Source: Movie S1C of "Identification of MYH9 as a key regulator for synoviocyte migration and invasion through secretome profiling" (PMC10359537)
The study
The authors profile proteins secreted by fibroblast-like synoviocytes from patients with rheumatoid arthritis (RA-FLSs), and test what one of them, MYH9 (the heavy chain of non-muscle myosin IIA), does in these cells, using siRNA knockdown and the myosin II inhibitor blebbistatin.

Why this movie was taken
It is one of a set of real-time wound assays comparing control and MYH9 siRNA, each with IL-1β or TGFβ. Here human RA-FLSs were transfected with MYH9 siRNA for 24 h (10 nM in the movie legend; the main figure legend says 50 nM), wounded with a pipette tip, and treated with IL-1β (1 ng/mL). Single panel, greyscale transmitted-light view that looks like phase contrast, with no fluorescent marker. The cell-free band is the wound. The printed clock (h:min:s) runs from 0:00:00 to 16:40:00 over 101 frames, about 10 min apart. Printed scale bar apparently 1000 µm (label partly garbled).

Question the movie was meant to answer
How do RA-FLSs given MYH9 siRNA behave at a scratch wound under IL-1β, and how far, if at all, does the gap change over about 16 h?

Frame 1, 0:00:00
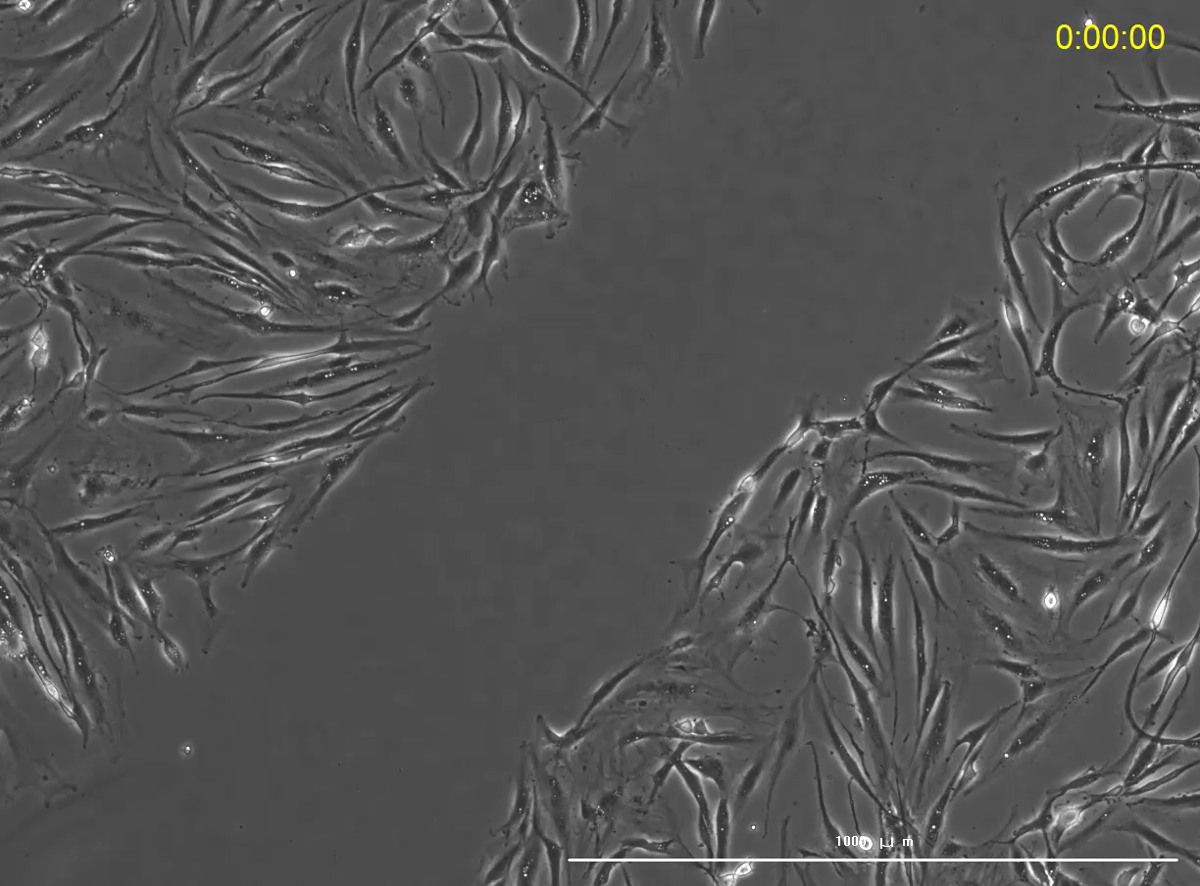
These are synovial fibroblasts from the joint lining of a patient with rheumatoid arthritis, the cells that in disease invade cartilage and bone. In culture they crawl individually, with only loose contacts: actin polymerisation pushes the front out, adhesions grip the substrate, and non-muscle myosin II pulls on actin to tension the adhesions, move the body forward and retract the tail. MYH9 siRNA should lower the IIA heavy chain, though related isoforms such as IIB may remain and knockdown cannot be seen here. IL-1β, acting largely through NF-κB and MAP kinases, gives the inflammatory drive. The test is whether cells short of this motor can still fill a wound.

At time zero the fibroblasts are well attached and mostly spindle-shaped, with some broad, flat cells and a few rounded, phase-bright ones that could be dividing or dying. The wound is essentially empty, roughly 500–600 µm across if the bar is 1000 µm. On one margin many cells already point their tips into the gap; on the other, several lie along the edge, probably reflecting their earlier packing or the scrape. Long, thin processes would fit weak tail retraction, but these fibroblasts are often elongated anyway, so without the control they cannot be credited to MYH9 loss.

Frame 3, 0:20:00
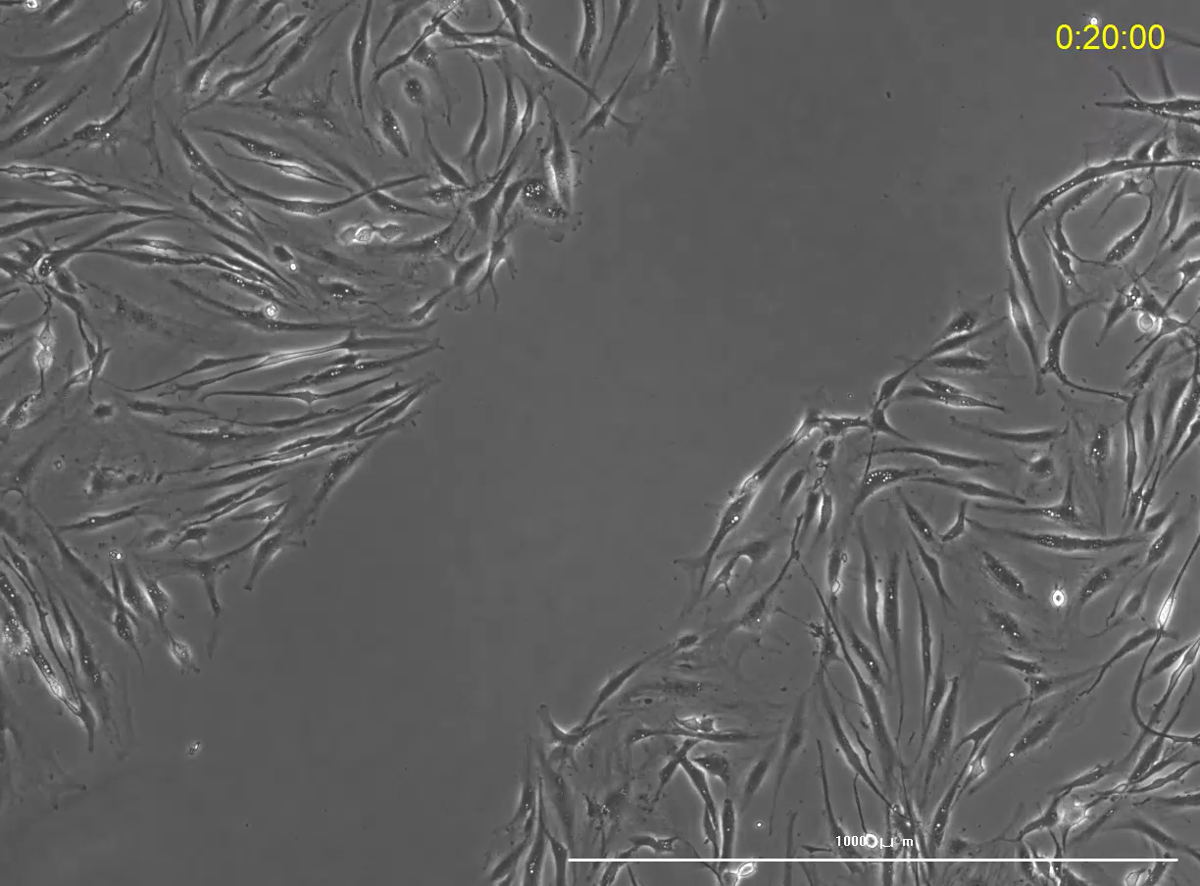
The edge fibroblasts have begun to protrude, but no body has started to close the wound. Both margins shift together by about 10 µm, which is drift of the field. Once that is discounted, cell bodies keep their places and neighbours, while several fronts still gain ground: a three-armed cell on the bundle side pushes one tip roughly 15 µm into the gap, the foremost tip of the aligned bundle gains about 10 µm, and the broad granular cell moves the edge of a thin lamella about 10 µm outward. Actin assembly at the leading edge can act this fast, well ahead of any movement of the nucleus and cell body.

This is too early to blame MYH9 knockdown. Fibroblast bodies commonly crawl roughly 10–30 µm per hour, so 20 minutes would yield only a few micrometres. If IL-1β was added near time zero, its early signalling may be under way, but gene-expression effects on motility would probably take longer. The cells remain spread, with no wave of rounding or detachment to suggest acute toxicity.

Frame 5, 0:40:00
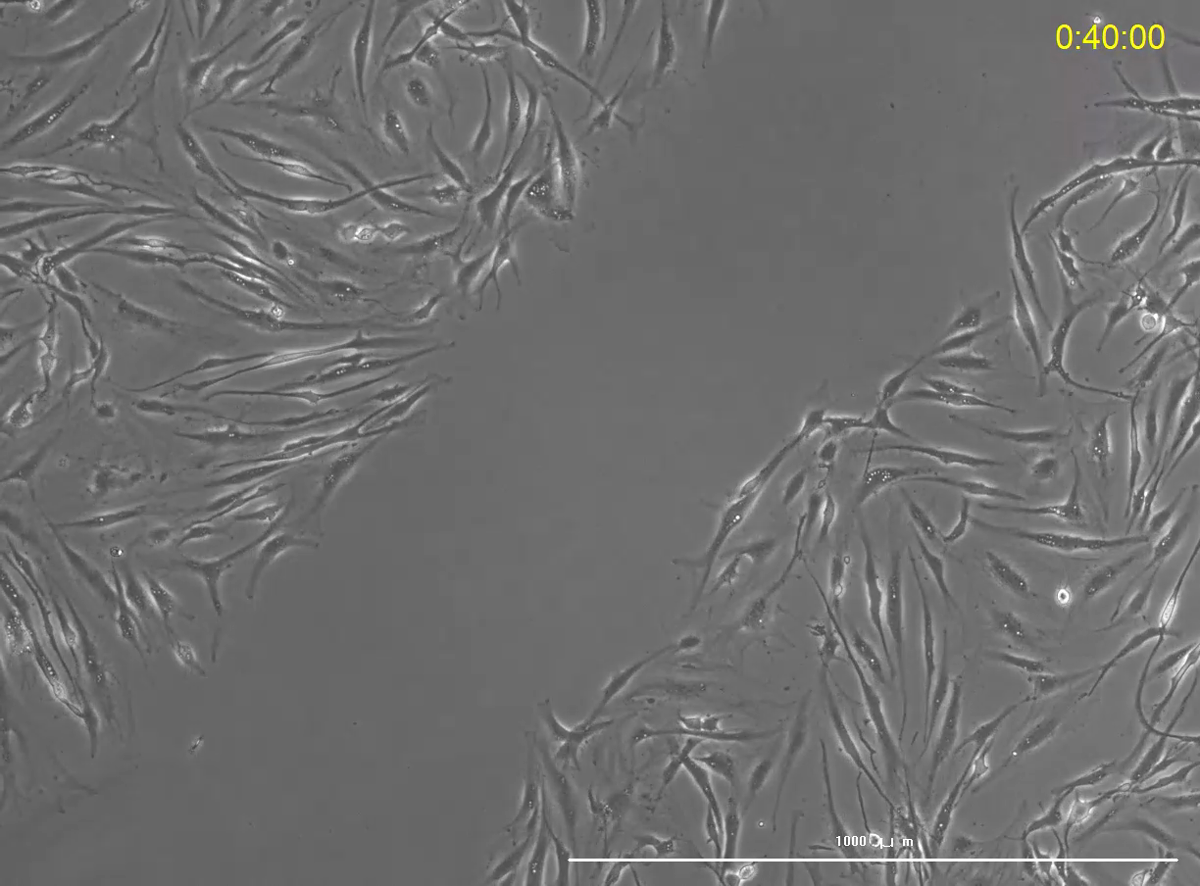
The margin fibroblasts keep sending protrusions into the wound, while their bodies stay behind. After allowing for continued field drift, the tips of the aligned spindle bundle gain another 10–15 µm. The three-armed edge cell farther along that margin pushes its small tip about 15 µm farther into the gap and lengthens its opposite arm along the margin by a similar amount, so it is stretching at two ends rather than committing to one front. This is probably actin assembly behind new adhesions. The protruding phase depends less directly on myosin IIA than body translocation and tail retraction do, so it would be expected to survive MYH9 knockdown and says little about the motor.

The broad granular cell also advances, as its lamella thins into a faint sheet whose edge moves outward by roughly 15 µm. On the opposite margin, one edge cell flattens, but the row of cells lying along the gap makes no clear advance. The wound is therefore still essentially open, and most neighbours keep their arrangement. Whether the bodies follow these tips will be the more informative test.

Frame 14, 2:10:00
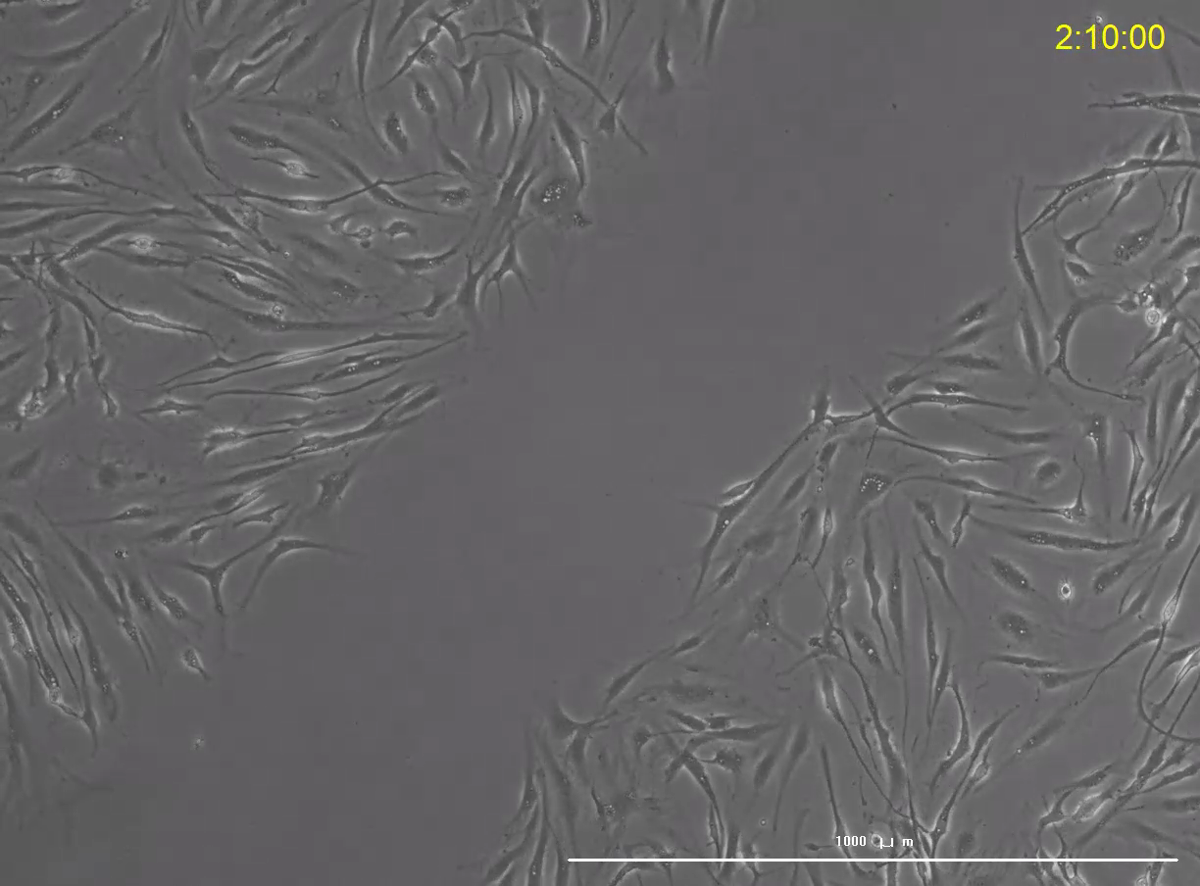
The edge fibroblasts are now probing the wound with longer processes, but few bodies have followed. The edge cell that carried the small splayed tip draws it into a thin process reaching roughly 75 µm farther into the gap, at a steady pace near 50 µm per hour. Its opposite arm lengthens too, by about 30 µm along the margin, while the body shifts only slightly. Two arms growing apart would balance each other's pull, which could hold the body still without any shortage of myosin II; weak pulling would look similar, and ordinary fibroblasts also pause this way.

Retraction is not abolished. A spindle cell beneath the aligned bundle shortens into a compact, angular cell, and a cell on the opposite margin swaps its low protrusion for a higher one aimed into the gap. Residual IIA or IIB could supply the force, or adhesions may simply have released.

Deeper in the sheet, the bright rounded group flattens and dims, perhaps as daughters re-spread after a division we did not see. The bundle tips gain only another 20 µm or so, leaving the gap nearly as wide.

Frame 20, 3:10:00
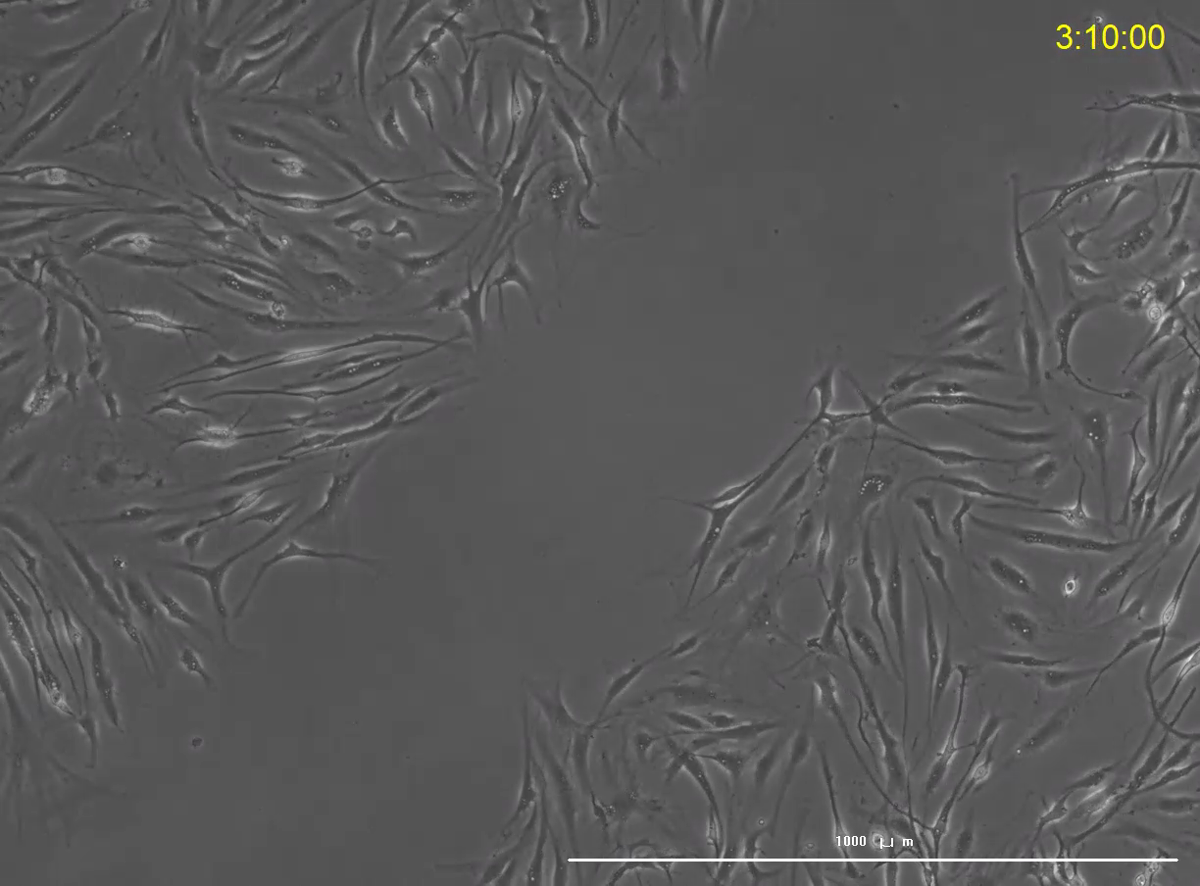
Fibroblasts on both margins are now extending into the wound, but this is still mostly protrusion. The edge cell with the long thin process lengthens it by roughly 40 µm, mainly in the first 20–30 minutes, and then largely stalls. As that front stalls, a faint second arm branches from the process from about 2:50 and runs down along the margin, already several tens of micrometres long, so actin assembly may have shifted to a rival front. The body moves only 15–20 µm and the opposite arm, no longer growing, stays attached. The bundle tips gain about 20 µm. On the opposite margin, an edge cell lengthens its process, and the small cluster sends splayed tips into the gap. These advances approach from both sides, so field drift cannot explain them.

The compact cell beneath the bundle stretches back into a spindle, which makes its earlier shortening look like reversible shape cycling rather than a completed step forward. Its adhesions probably still bear tension, whichever myosin II isoform supplies it. The bodies remain near the original margins. This fits reduced IIA traction, but also ordinary early exploration, which the control would have to exclude.

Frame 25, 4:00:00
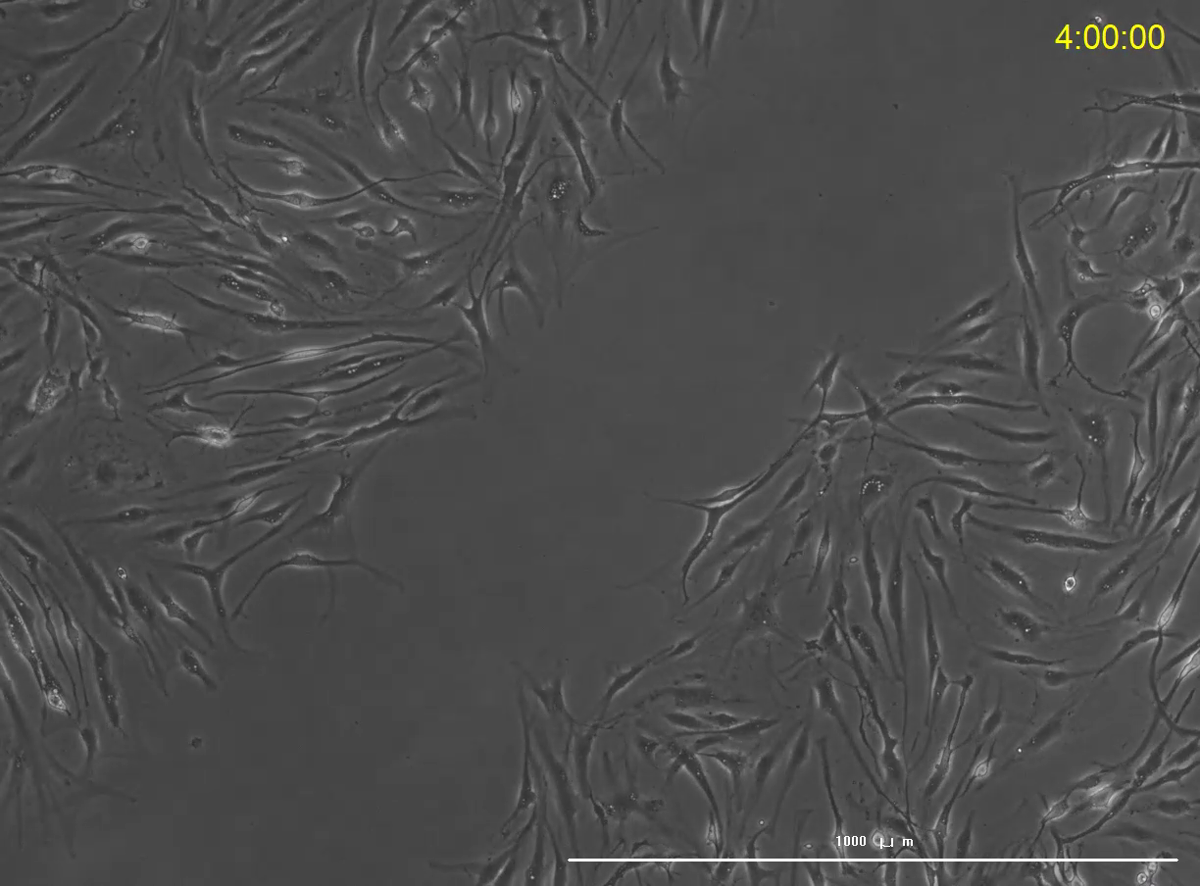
The wound-edge fibroblasts are still probing more than travelling, but body movement is starting to appear. The long-process edge cell resumes extension after its stall, gaining roughly another 35 µm, and its second arm, running along the margin, sharpens and lengthens slightly. Its body edges 15–20 µm after the front while the opposite arm still grips. Some force is therefore reaching the body, whether from remaining IIA, IIB or tension along the front process, but not enough to free the far end.

A maintained branch shows that protrusion is not confined to one dominant front. Weak myosin II can favour such competing protrusions, although control fibroblasts also branch.

Farther along that margin, an edge cell beside the bundle spreads faint, thin extensions several tens of micrometres into the gap, and its body begins to move in behind them. On the opposite margin, the multi-armed cell adds a fine process, with its body nearly in place. Most cells behind keep their arrangement, so advance remains limited to individual edge cells and the wound is only slightly narrower locally.

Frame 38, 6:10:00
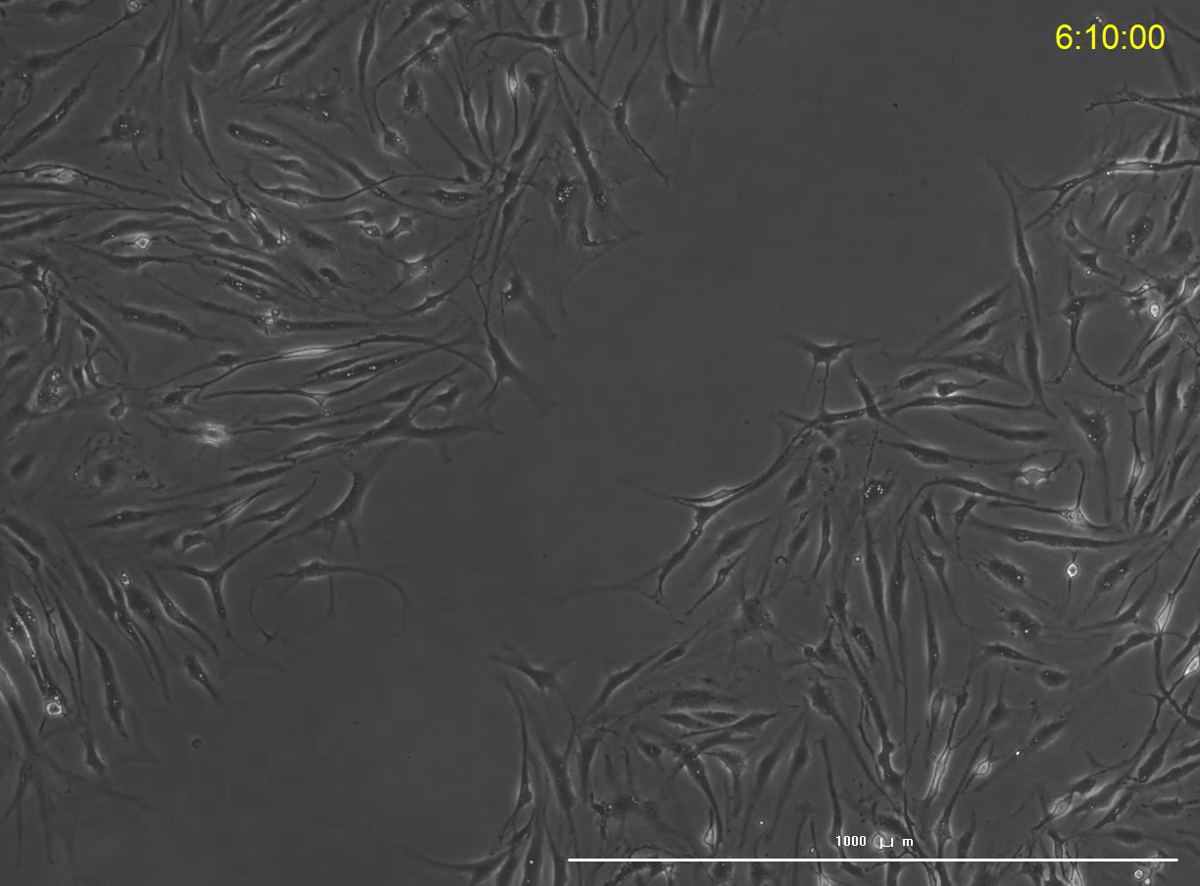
Some edge fibroblasts are now moving their bodies as well as their fronts. One beside the bundle carries its body roughly 75 µm into the wound behind a fanned lamella, about 35 µm per hour, drawing out a thin tail. On the opposite margin, a spindle cell spreads into a T shape by about 5 h and shifts outward, but two slender tethers still hold it back. Traction is therefore sufficient for body movement in these cells, whether from residual IIA, IIB or front adhesions. Tail release looks like the slower step, as weak IIA would predict, though only the control can show whether this is abnormal.

The long-process cell's body hardly advances. The arm that had anchored it along the margin instead regrows from its end, curving some 50–70 µm round toward the gap, so this is a redirected protrusion and not a slack tail. The multi-armed cell's processes extend by tens of micrometres, so the gap narrows locally, partly through tips.

Behind the edge, one flat cell contracts into a bright, compact form without visibly dividing, so contraction or detachment remains possible. Most cells there hold their places, so this is not sheet-wide migration.

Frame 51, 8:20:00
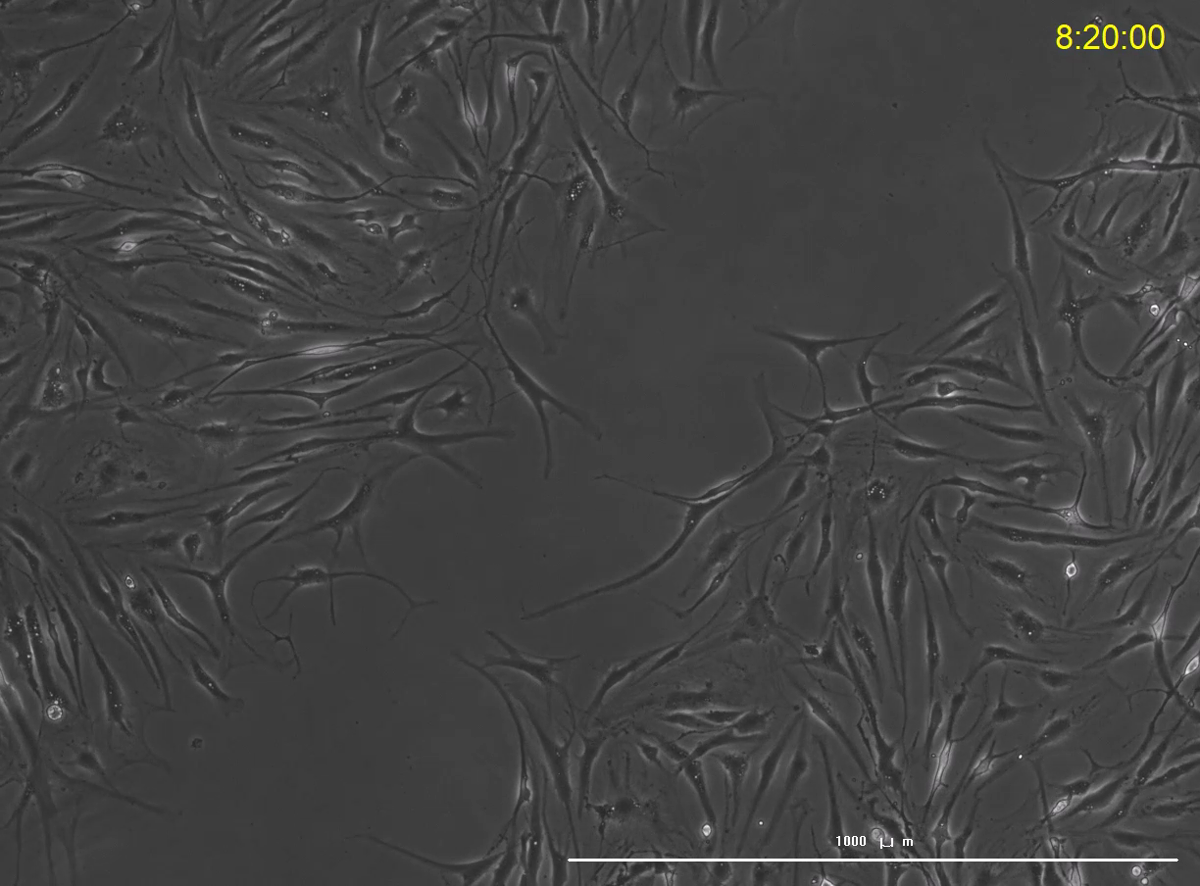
The leading fibroblasts are turning broad fronts into a few long arms. In other cells a branched shape with long trailing extensions follows loss of myosin IIA (PMC8391736), though control synoviocytes can branch too. Beside the bundle, the advancing cell's fan resolves into two arms while its body moves on by roughly 50 µm, still trailing a long tail. A branched cell at the bundle tip also forks. On the opposite margin, the multi-armed cell's splayed foot becomes one long, tapered process by about 7:20, then extends more slowly. Opposing tips now come within roughly 65 µm, without visible contact, but the wound elsewhere remains wide open.

The T-shaped cell spreads its arms widely and shifts only slightly. Both tethers remain, one thick and one now very fine, so its rear is thinning rather than letting go. The cell with the bowed arm keeps its body almost in place while that arm grows farther into the gap.

Behind the edge, the bright contracted cell re-spreads by about 7:20, which argues against detachment or death. It stays a single body throughout and flattens into one multi-armed cell, so this was most likely a transient contraction, roughly two hours long, and not a division.

